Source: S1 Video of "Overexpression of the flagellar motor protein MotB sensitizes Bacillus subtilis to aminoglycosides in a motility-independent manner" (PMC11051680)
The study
The authors delete or overexpress flagellar motor proteins, which use the flow of protons across the membrane to turn the flagella, and test antibiotic susceptibility and swimming.

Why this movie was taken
It is the control of a four-strain single-cell motility assay: wild-type B. subtilis carrying the empty vector pDR110 (WT/EV). The other strains overexpress MotB, lack motB, or lack motB and overexpress it. Overnight culture was mixed with fresh LB containing 1 mM IPTG (the inducer) in a thin chamber between coverslips and filmed with a 100x objective, at 5 frames per second for 20 s. Left: bright field, no fluorescent marker. Right: cells detected and trajectories found by automated tracking (TrackMate) in the same field; circles appear to mark detected cells and coloured lines their tracks. The meaning of the line colours is not stated. No clock is printed. Scale bar 10 µm.

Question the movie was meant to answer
How do individual cells of the control strain move in liquid medium, and how far and fast do they travel?

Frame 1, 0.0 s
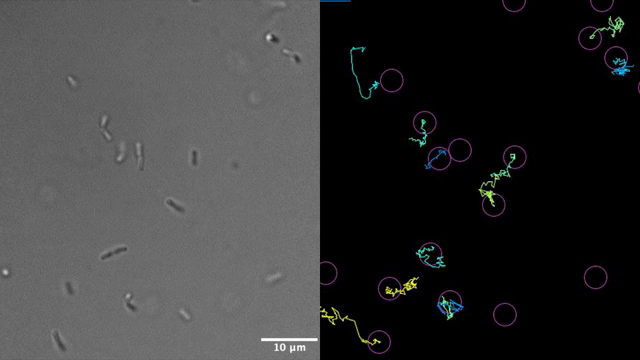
These are rod-shaped Bacillus subtilis cells, each of which can carry many flagella over its body. From other work, MotA and MotB form the stator units: MotB anchors to the peptidoglycan, and protons entering through the complex drive MotA against the rotor. When the flagella bundle, the cell runs; when rotation reverses, it tumbles and reorients. This strain has its normal motB and an empty vector, so IPTG should induce no extra MotB, and its movement is the baseline for the other three strains.

Roughly fifteen rods are scattered through the liquid, most a few micrometres long. Some are joined end to end, probably daughters that have divided but not separated. Their differing contrast suggests they lie at different depths, so cells may leave focus as they move. The very bright, rounded body could be a spore or a cell seen end-on.

A still frame cannot show who is swimming, but tracks are already drawn, so they probably cover later frames. Most are jagged and confined to a few micrometres, as expected from Brownian jostling or weak propulsion; two include smoother stretches of several micrometres, which could be short runs or drift. Fast swimmers may be under-represented, because at 5 frames per second the tracker can lose them.

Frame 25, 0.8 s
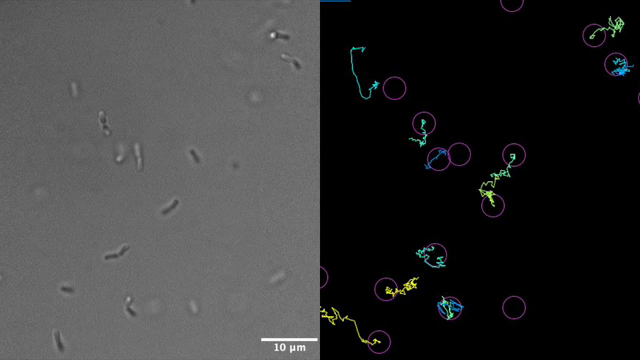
The control cells mostly turn in place rather than run. The fastest I can follow, the small cell at lower right of centre, shifts about 2 µm in 0.8 s, whereas running *B. subtilis* at 15-25 µm/s (PMC9069135) would cover 12-20 µm. The rod near the middle of the field swings by about 65° in one frame, and a shorter rod near the lower left turns about 40-70° per frame, three steps of four in the same sense if each is the smaller angle. Brownian rotation should turn a 3 µm rod only about 15-20° in 0.2 s, so flagellar torque probably contributes, perhaps as tumbling or poorly bundled flagella; a tilt through depth could mimic part of the swing.

The joined pair below the middle goes from nearly straight to bent at its junction, as expected for sister cells still linked by a flexible septum. One faint cell on the right loses its detection as it fades, probably by leaving focus.

The bright body near the top now shows an attached rod, so it is probably a tilted cell's pole or a spore at its end, not a separate body.

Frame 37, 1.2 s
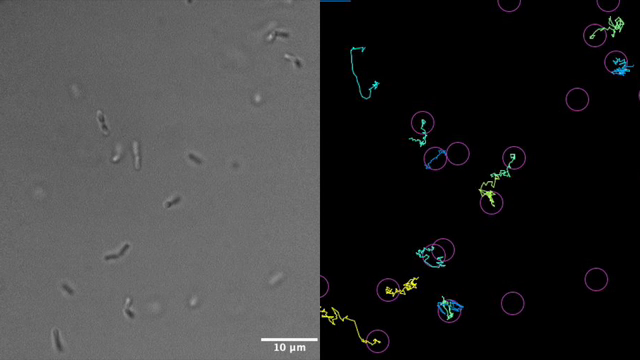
The control cells still reorient without running: over 0.4 s, none that I can follow moves more than about 1 µm. The short rod near the lower left turns most, about 65-80° per frame in one sense, from nearly horizontal through steep to a diagonal on the other side. Steps this large in 0.2 s, continuing the main sense of its earlier turning, fit flagellar torque, though tilt through depth could add to them. The rod near the middle now turns only about 10-20° per frame, which Brownian rotation alone could explain, so its earlier fast swing was not sustained.

The joined pair below the middle straightens and then bends again, supporting a flexible link between sister cells. When it bends, the tracker marks it as two cells, so some track steps may reflect switching between a pair and its halves rather than travel.

Cells also turn or drift through depth: one at upper left fades and loses its detection, while one at upper right sharpens and gains one. The bright pole near the top dims, which favours a tilted cell over a spore.

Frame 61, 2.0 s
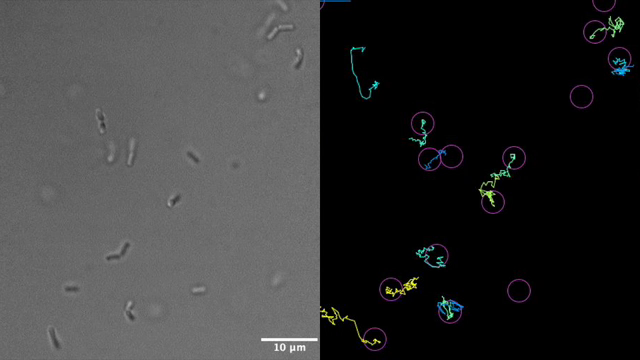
Most control cells still rotate and jostle in place, but one travels farther than thermal motion easily explains. The small cell at lower right of centre moves about 2.3 µm in 0.8 s, in the direction it has held since the start, making about 5 µm in 2 s, while changing from a compact spot to a horizontal rod. It has probably tipped from end-on to flat. Brownian motion would typically give about 1 µm in 0.8 s, or 1.5 µm in 2 s, so slow propulsion is likely, although tipping or local flow could contribute. Other cells shift in different directions, arguing against one uniform drift.

The short rod near the lower left turns on by about 65°, makes a step near 90° whose sense is ambiguous, then turns about 60° more in its earlier sense, which fits flagellar torque. The upper-right cell turns more gradually toward upright, while the linked pair above it now shows both halves in focus, bent at their junction.

The pair below the middle stays bent, yet its two detections become one, which later jumps from one half to the centre. Bending alone therefore does not cause the split I described earlier, and that jump is not travel.

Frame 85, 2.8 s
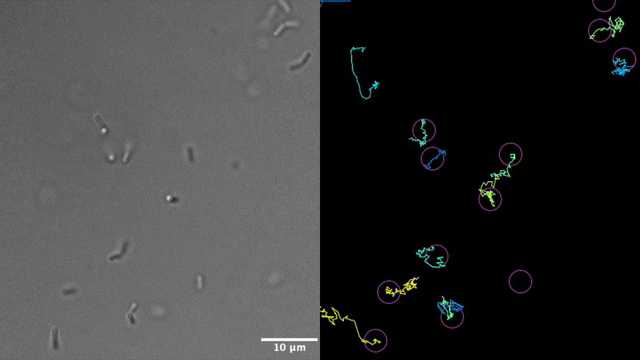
The control cells still tumble through depth rather than run, and none I can follow shifts more than about 2 µm in 0.8 s. The short rod at lower left turns about 190° in one sense while it shrinks to a dark spot by 2.3-2.4 s and lengthens again, so it tips nearly end-on as it rotates. Tilt can enlarge single steps, and angles are rough while the cell is foreshortened, but it would not keep them in one sense, so flagellar torque is still the better explanation.

The small cell at lower right of centre shifts about 1.5 µm while turning from horizontal to upright. That alone is close to thermal motion, but it holds the same general direction, for about 6.5 µm since the start, where diffusion would typically give about 2 µm. Slow propulsion, near 2 µm/s, therefore gains support.

At upper left, one rod gains a bright pole between 2.7 and 2.8 s. Spore formation takes hours, so tilt or focus probably explains it, although an existing spore coming into view is possible. Two cells just below keep separate bodies while the tracker drops one, then switches to the other; that step is not travel.

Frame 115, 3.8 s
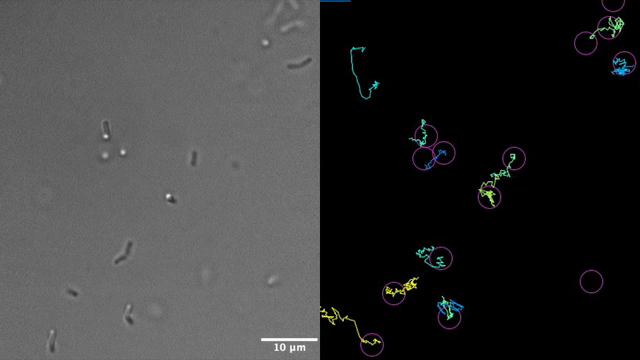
Most control cells turn through depth, and apart from one slow traveller none that I can follow moves more than about 1.5 µm in this second. The small cell at lower right of centre shifts a further 1.9 µm while blurring, so it has covered about 8 µm in one general direction in 3.8 s, roughly 2 µm/s, several times what diffusion would typically give. Two neighbours at upper left shrink from rods to compact bright spots, as expected when cells tip end-on. The bright-poled rod above them dims and brightens again within half a second, so its glow probably comes from tilt or focus rather than spore formation. The short rod at lower left stays in place but keeps turning, four of its five steps in its earlier sense.

The small cell's detection is lost as it leaves focus, while another cell sharpens several micrometres away; that jump of the detection is not a run. A bright cell also comes into focus near the upper-right linked pair, which blurs.

These cells were diluted from an overnight culture. In other work, *B. subtilis* populations mix cells that express flagellar genes with others that do not (PMC6282208), so many here may be weakly motile or non-motile, despite intact motB.

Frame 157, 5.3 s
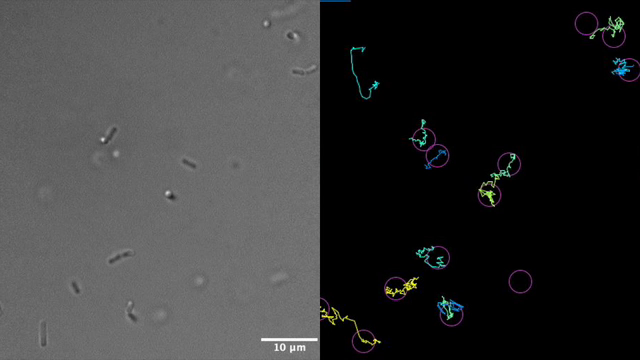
The control cells mostly hold their places, but the short rod at lower left now gives the best evidence of a working flagellar motor. It turns about 20-65° per frame, always in the same sense if each step is the smaller angle, making nearly a full turn while its centre shifts only about 1 µm. It continues the sense it has favoured since the start, about two and a half turns in 5 s. Brownian rotation should reverse at random, so flagellar torque is well supported. The cell may be tethered to the glass by a flagellum or turning freely, though its identical ends leave the exact angle of each step uncertain.

Other cells do not run: the long rod below it shifts about 2 µm in 1.5 s. The middle rod stays nearly end-on with a bright pole, while its smaller neighbour turns roughly 60° after 4.8 s, too briefly to separate torque from chance.

At lower right, one cell blurs and loses its detection while the small travelling cell, over 10 µm away, sharpens and regains one, so that apparent jump is not swimming. A cell at upper right shortens as it tips toward end-on.

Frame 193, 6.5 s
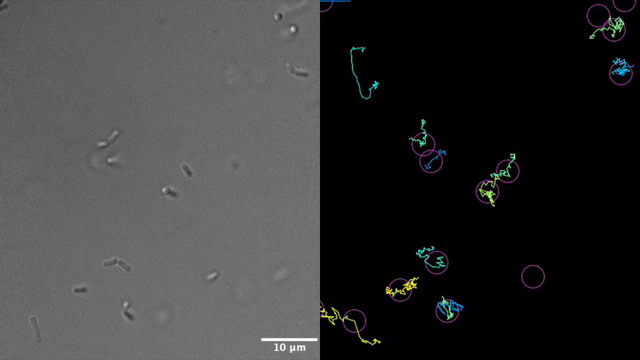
The control cells still turn and jostle without running, and the short rod at lower left no longer keeps up steady rotation. It swings about 95° in one sense by 5.9 s, then either reverses by about 75° or continues through a larger angle, and is nearly still by 6.5 s. Its centre shifts about 1 µm. A motor that pauses or reverses would fit, because the earlier turns in one sense were too sustained for chance.

At upper left, the bright "pole" lengthens into a rod-like body joined to its neighbour at an angle. It is therefore probably a tilted sister cell rather than a spore. The pair below the middle also bends more sharply at its junction.

The small cell at lower right, back in focus, moves about 2.4 µm, mostly after 6.1 s, while sharpening into a rod. Weak propulsion is likely, given its earlier travel, but tipping and thermal motion could contribute. The long lower-left rod shifts about 1.5 µm; its larger detection jump is from one end to the other.

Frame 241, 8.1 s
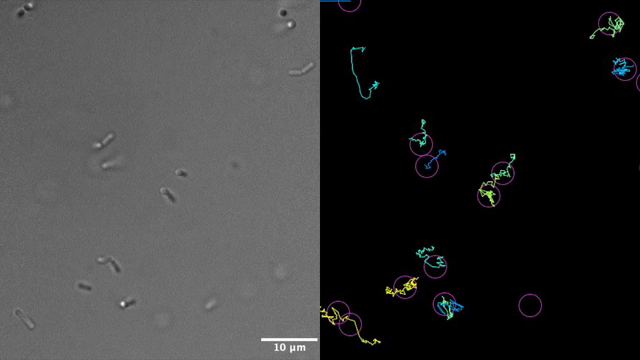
Most control cells still tumble in place, but two now travel farther than thermal motion easily explains. At lower right, the small cell blurs, loses its detection and sharpens again about 5 µm away; its faint image shifts the same way throughout, so this is one cell moving at about 3 µm/s. It has turned round, heading back from the way it first travelled. At upper left, a joined or touching pair enters the field and advances about 4 µm, mostly after 7.0 s, although emergence from the edge exaggerates this. Their different directions argue against uniform drift and favour weak propulsion, far slower than typical running.

The short rod at lower left stays nearly horizontal until 7.0 s, then turns through almost half a turn, mostly in its earlier sense, ending near horizontal by 8.1 s and moving only about 1 µm. This pause and restart fits an intermittent motor, though tilt remains possible.

The middle rod lengthens and loses its bright pole, again favouring tilt over a spore, while its small neighbour tips toward end-on. The long lower-left rod is detected as two ends, so that split is not division.

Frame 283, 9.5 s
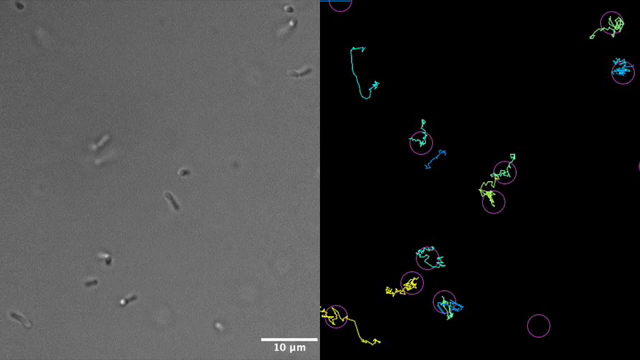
Two control cells now show slow propulsion, while the others keep turning in place. The small cell at lower right moves about 4 µm in 1.4 s, nearly 3 µm/s, always in roughly the same direction, as it changes from a blurred rod to a spot and then to a horizontal rod. Thermal motion would typically give 1-1.5 µm. It has no drawn track, so the displayed tracks miss its travel.

The upper-left pair parts: one cell stays near the edge as a dark spot, while the other tips end-on at about 8.5 s, leaves focus and moves roughly 3 µm toward the field's interior as a broad blur. They were therefore touching or already separating, not held by an intact septum, and the blur keeps the tracker from detecting the one that travels.

The short rod at lower left swings by tens of degrees over about a second, then partly back, slowly enough for Brownian rotation. The middle rod's small neighbour becomes a spot, first bright and then dark, as expected from tipping and changing depth. The linked pair below the middle also foreshortens, so its roughly 2 µm detection shift partly reflects tilt.

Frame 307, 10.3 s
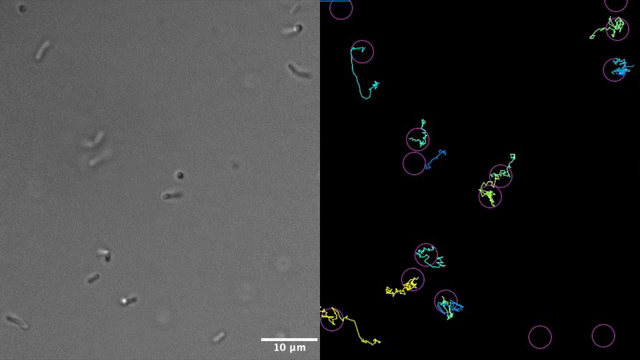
The middle rod now turns steadily in one sense, which supports a working flagellar motor in at least one more control cell. It swings through vertical to nearly horizontal, about 110-120° in 0.8 s, while its centre shifts only about 1 µm. Thermal rotation would typically give 30-40° and reverse at random, so torque without effective forward thrust is likely, perhaps from a poorly bundled or surface-tethered flagellum; tilt could exaggerate the angle. Its small neighbour only flickers between rod and spot.

The lower-right cell keeps travelling, about 2 µm, while lengthening from a spot into a rod. This supports weak propulsion, though it is slower than before and tipping may contribute.

At upper left, the blurred cell that left its companion sharpens into a rod and shifts about 3 µm further inward. It has covered roughly 6 µm in 1.8 s, about 3 µm/s, so slow propulsion is likely, with some sinking or rising as its focus changes. It is newly detected at one end of the long smooth track. That track may therefore be its upcoming travel, which later frames can test.

The short lower-left rod swings about 40° after 9.9 s, in place.

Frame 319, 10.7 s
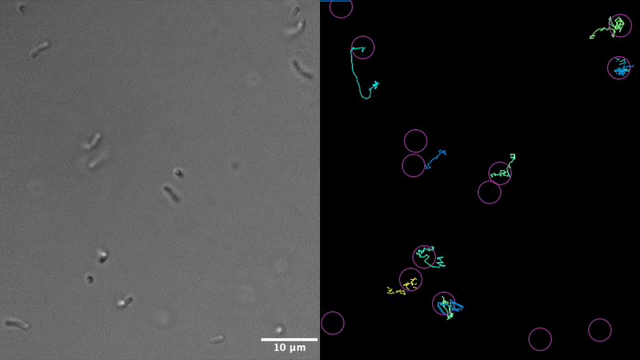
The middle rod keeps turning without travelling, which adds support for flagellar torque with little thrust. It swings about 55° in 0.4 s, both steps in the same sense and the second larger, while its centre shifts less than 0.5 µm. Thermal rotation would typically give 20-30°, so chance is less likely but not excluded.

The small rod near the lower edge shifts only about 0.5 µm while turning to nearly horizontal, so its slow travel has paused, as weak or intermittent propulsion would allow. The upper-left rod turns about 30° but advances under 1 µm, so it has not yet followed the long track I linked to it.

The short lower-left rod shrinks to a dark spot, probably by tipping end-on, and the upper-right linked pair becomes visibly bent. A bright cell appears beside the scale bar that covered it, so it is not a new arrival.

Several drawn tracks vanish although their cells remain detected, so losing a track does not mean a cell stopped or left.

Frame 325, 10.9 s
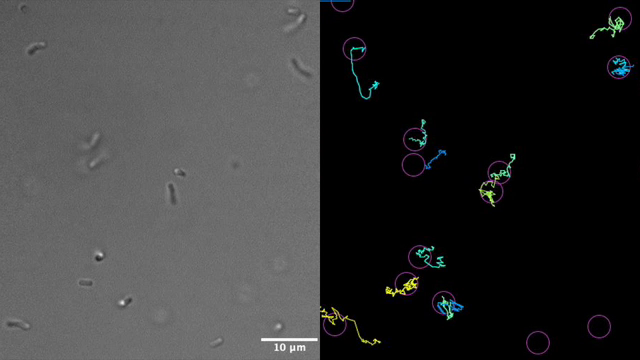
The middle rod turns about 30° further in 0.2 s, while its centre shifts less than 0.5 µm. This appears to continue its swing from near-horizontal toward upright. Thermal rotation alone would usually give 15-20°, so this one step is weak evidence, but its repeated turning in one sense still favours flagellar torque with little thrust.

The short lower-left rod changes from a dark spot back to a flat rod about 1 µm away. It has probably tipped from end-on, without needing propulsion.

The upper-left rod shifts under 1 µm toward the bend in its long track, and its body now looks bent, perhaps a linked pair. Its detection jumps about 1.5 µm, partly by moving to the other end, so this only weakly supports my idea that the track shows upcoming travel. The upper-right linked pair straightens, again suggesting a flexible junction.

The tracks that vanished at 10.7 s return, so that loss was a brief display gap.

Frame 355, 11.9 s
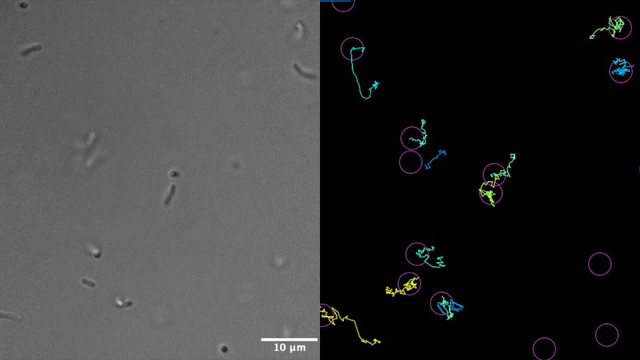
The middle rod mostly keeps turning in its earlier sense, with one brief interruption. It swings about 50-60° through upright by 11.6 s, swings back about 30° while it foreshortens, then leans out again, with its centre shifting about 1 µm. A motor that pauses or reverses would fit, but because the cell is tilted at that moment the back-swing may be partly apparent. The short lower-left rod only rocks back and forth by tens of degrees in place, which needs no propulsion.

The small cell near the lower edge tips from a flat rod to a dark, end-on spot and shifts about 1.6 µm, only modestly more than thermal motion would give, so its travel is slower than at 8-10 s. The long lower-left rod slides about 1.5-2 µm end-first and partly leaves the field. The upper-left rod straightens but moves under 1 µm, so it still has not followed the long track.

A blurred cell at right sharpens enough to gain a detection, a focus change rather than an arrival by swimming.

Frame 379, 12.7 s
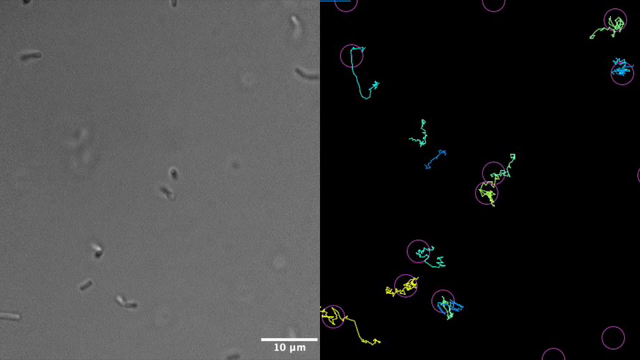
The middle rod turns steadily again. It goes from leaning upright through horizontal to a diagonal on the other side, about 110° in 0.8 s, with every step in the same sense as before the brief back-swing and its centre shifting about 1 µm or less. Thermal rotation would typically give 30-40°. A flagellar motor with little thrust fits this persistent sense far better than chance, though tilt can exaggerate the angles. The short lower-left rod swings about 75° by 12.6 s, then partly back, so its rocking is less informative.

The small cell at the lower edge lengthens from a spot to a rod and moves about 2 µm steadily outward, supporting intermittent weak propulsion, with tipping contributing. The upper-left rod moves about 1 µm, mostly after 12.3 s, along its long track, as it should if that track records its coming travel.

The blurred neighbours at centre-left fade and lose their detections, leaving focus rather than swimming away.

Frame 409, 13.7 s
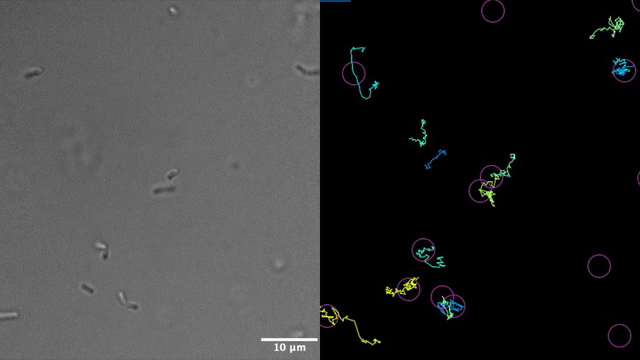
The upper-left rod now travels along the long smooth track, so that track recorded its upcoming movement. It covers about 3 µm in 1 s in one direction, where thermal motion would typically give 1-1.5 µm. However, it moves nearly broadside, whereas a propelled rod usually travels along its length. Off-axis flagellar thrust is possible, and so is local flow or sinking along a tilted path, although most neighbours do not share the movement.

The middle rod gives its longest steady rotation yet. It turns about 130° more in the same sense as before, roughly 20-30° per frame, with its centre shifting less than 1 µm. This strengthens the case for flagellar torque with little thrust, perhaps on a tethered cell; its lengthening shows that it also flattens.

The short lower-left rod tips briefly end-on. The small cell leaves past the lower edge by 13.4 s, having covered about 15 µm in the 7 s since it turned round, roughly 2 µm/s. The lowest linked pair bends more sharply and is detected as two.

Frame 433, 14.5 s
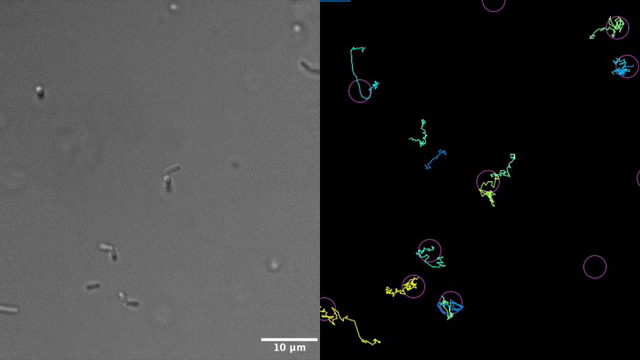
The upper-left rod speeds up along its long track, covering about 3.5-4 µm in 0.8 s, or 4-5 µm/s, in nearly one direction. This strengthens the case for directed movement. The rod also foreshortens and gains a bright pole, so it has tipped and now points roughly along its path; that weakens my earlier objection that it moves broadside. Slow flagellar propulsion fits, but local flow or sinking remains possible.

The middle rod turns about 90° more, in the same sense, with its centre shifting only about 1 µm. It turns fast until 14.0 s, slows, then swings upright by 14.5 s. Adding this to the turns since 11.9 s gives nearly a full revolution, which favours an unsteady flagellar motor over chance. Its small neighbour lengthens and nearly touches it, and contact could alter the turning.

The short lower-left rod starts turning again: after one step near 90° whose sense is ambiguous, it goes about 60° in the sense of its first bout. A cell at upper right gains a detection by sharpening into focus, without swimming in.

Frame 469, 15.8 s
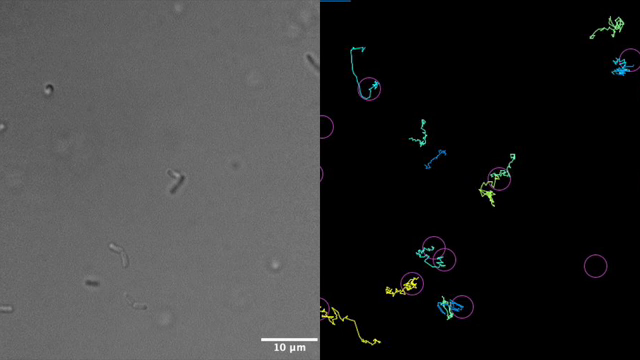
The short lower-left rod again gives strong evidence of a working flagellar motor. It swings in one sense throughout, taking each step as the smaller angle: 15-40° per frame at first, then roughly 65-80° after 14.9 s, adding up to nearly a full turn in 1.3 s. Its centre shifts under 1 µm, as a tethered cell or one turning freely could do over so short a time.

The upper-left rod follows its track round a U-bend, moving about 2 µm forward, then about 1.5 µm back after 15.2 s. Steady flow or sinking would not reverse it, so slow, curved swimming is better supported, though its speed is falling and it is still tilted.

The middle rod keeps its sense of rotation even while it tips. Between 14.5 and 15.4 s its out-of-focus bright pole sweeps from one side of the cell round to the opposite side, a half turn made partly out of the plane, and the rod then flattens and swings about 55° more. Its small neighbour touches one end of it. The two lay well apart earlier in the movie, so they are not linked sisters, though contact could affect the turning.

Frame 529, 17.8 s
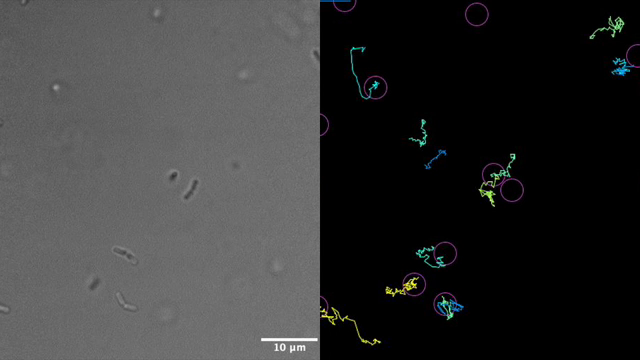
The upper-left rod has stopped swimming: after its U-bend it stays within about 1.5 µm for 2 s, mostly as an end-on bright spot. Its directed travel was a brief, slow run, and its track ends in the same tight jitter as its neighbours', so weak, intermittent propulsion remains the best reading.

The short lower-left rod keeps turning about a nearly fixed centre. Its first step is close to 90°, so its sense is ambiguous, but every later step has the same sense, together about 330° in 1.8 s, again favouring a working motor.

The middle rod turns about 130° in one sense by 17.1 s, passes through an end-on spot, then flattens and turns on in that sense. Its centre also shifts about 2.5 µm, and by 17.8 s a gap of about 3 µm separates it from its small neighbour, which barely moves. The turning goes on after the two part, so contact was not its main cause and flagellar torque gains support; the travel argues against tethering. The linked pair below nearly straightens.

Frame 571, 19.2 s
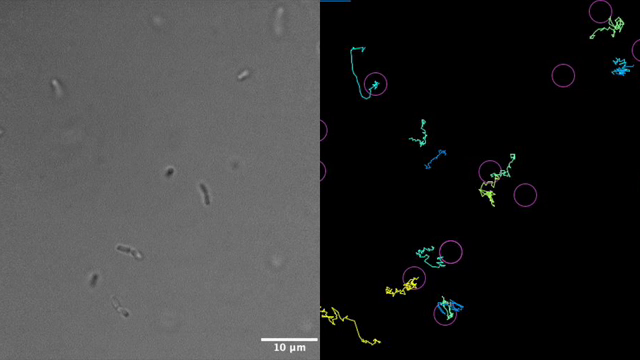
The middle rod still turns steadily in one sense, as a working flagellar motor would drive it. It swings about 130° in 1.4 s, from a steep diagonal through horizontal to nearly upright on the other side, where thermal rotation would typically give about 45°. It foreshortens midway, so tilt exaggerates some steps. Since 10.3 s it has made about two and three-quarter turns with only one brief back-swing, far beyond chance. Its centre also shifts about 2.5 µm, away from its small neighbour, so it is not tethered; a free cell with weak, poorly directed thrust fits better.

The short lower-left rod swings about 140° by 19.0 s, nearly all in one sense, then about 60° more. Its centre shifts under 1 µm here but has drifted nearly 2 µm since 14 s, about what diffusion allows, so it is turning freely or only loosely attached.

The upper-left rod lengthens from a spot without resuming travel. The lowest linked pair straightens while its detection switches between halves, which is not travel. Two upper-right cells gain detections by sharpening into focus. No cell I can follow makes a fast run.

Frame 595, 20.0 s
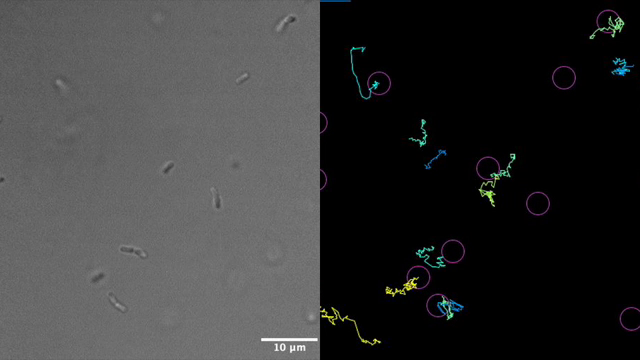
The short lower-left rod again turns as a motor-driven cell would. It swings about 135-140° in one sense, fastest in the first quarter second, while its centre shifts under 1 µm. Thermal rotation would typically give 30-40°, so flagellar torque remains the best reading, on a cell that is free or loosely held.

The middle rod stops rotating and drifts steadily about 2.5 µm, staying within about 25° of upright. That exceeds typical thermal motion and further weakens tethering, but the rod moves largely broadside, so local flow could contribute to any weak thrust. It lies off every drawn track, so its travel is missed.

The upper-left rod does not resume its run. A top-right cell, and one at lower right that gains a detection, sharpen into focus rather than arriving.

Over 20 s, most of these control cells reorient in place, two rotate persistently in one sense, and a few travel 6-15 µm at about 1-5 µm/s. This is a weakly motile baseline, probably reflecting the overnight culture, so a drop in swimming would be easier to see in rotation and in the farthest travellers than in a typical cell's displacement.

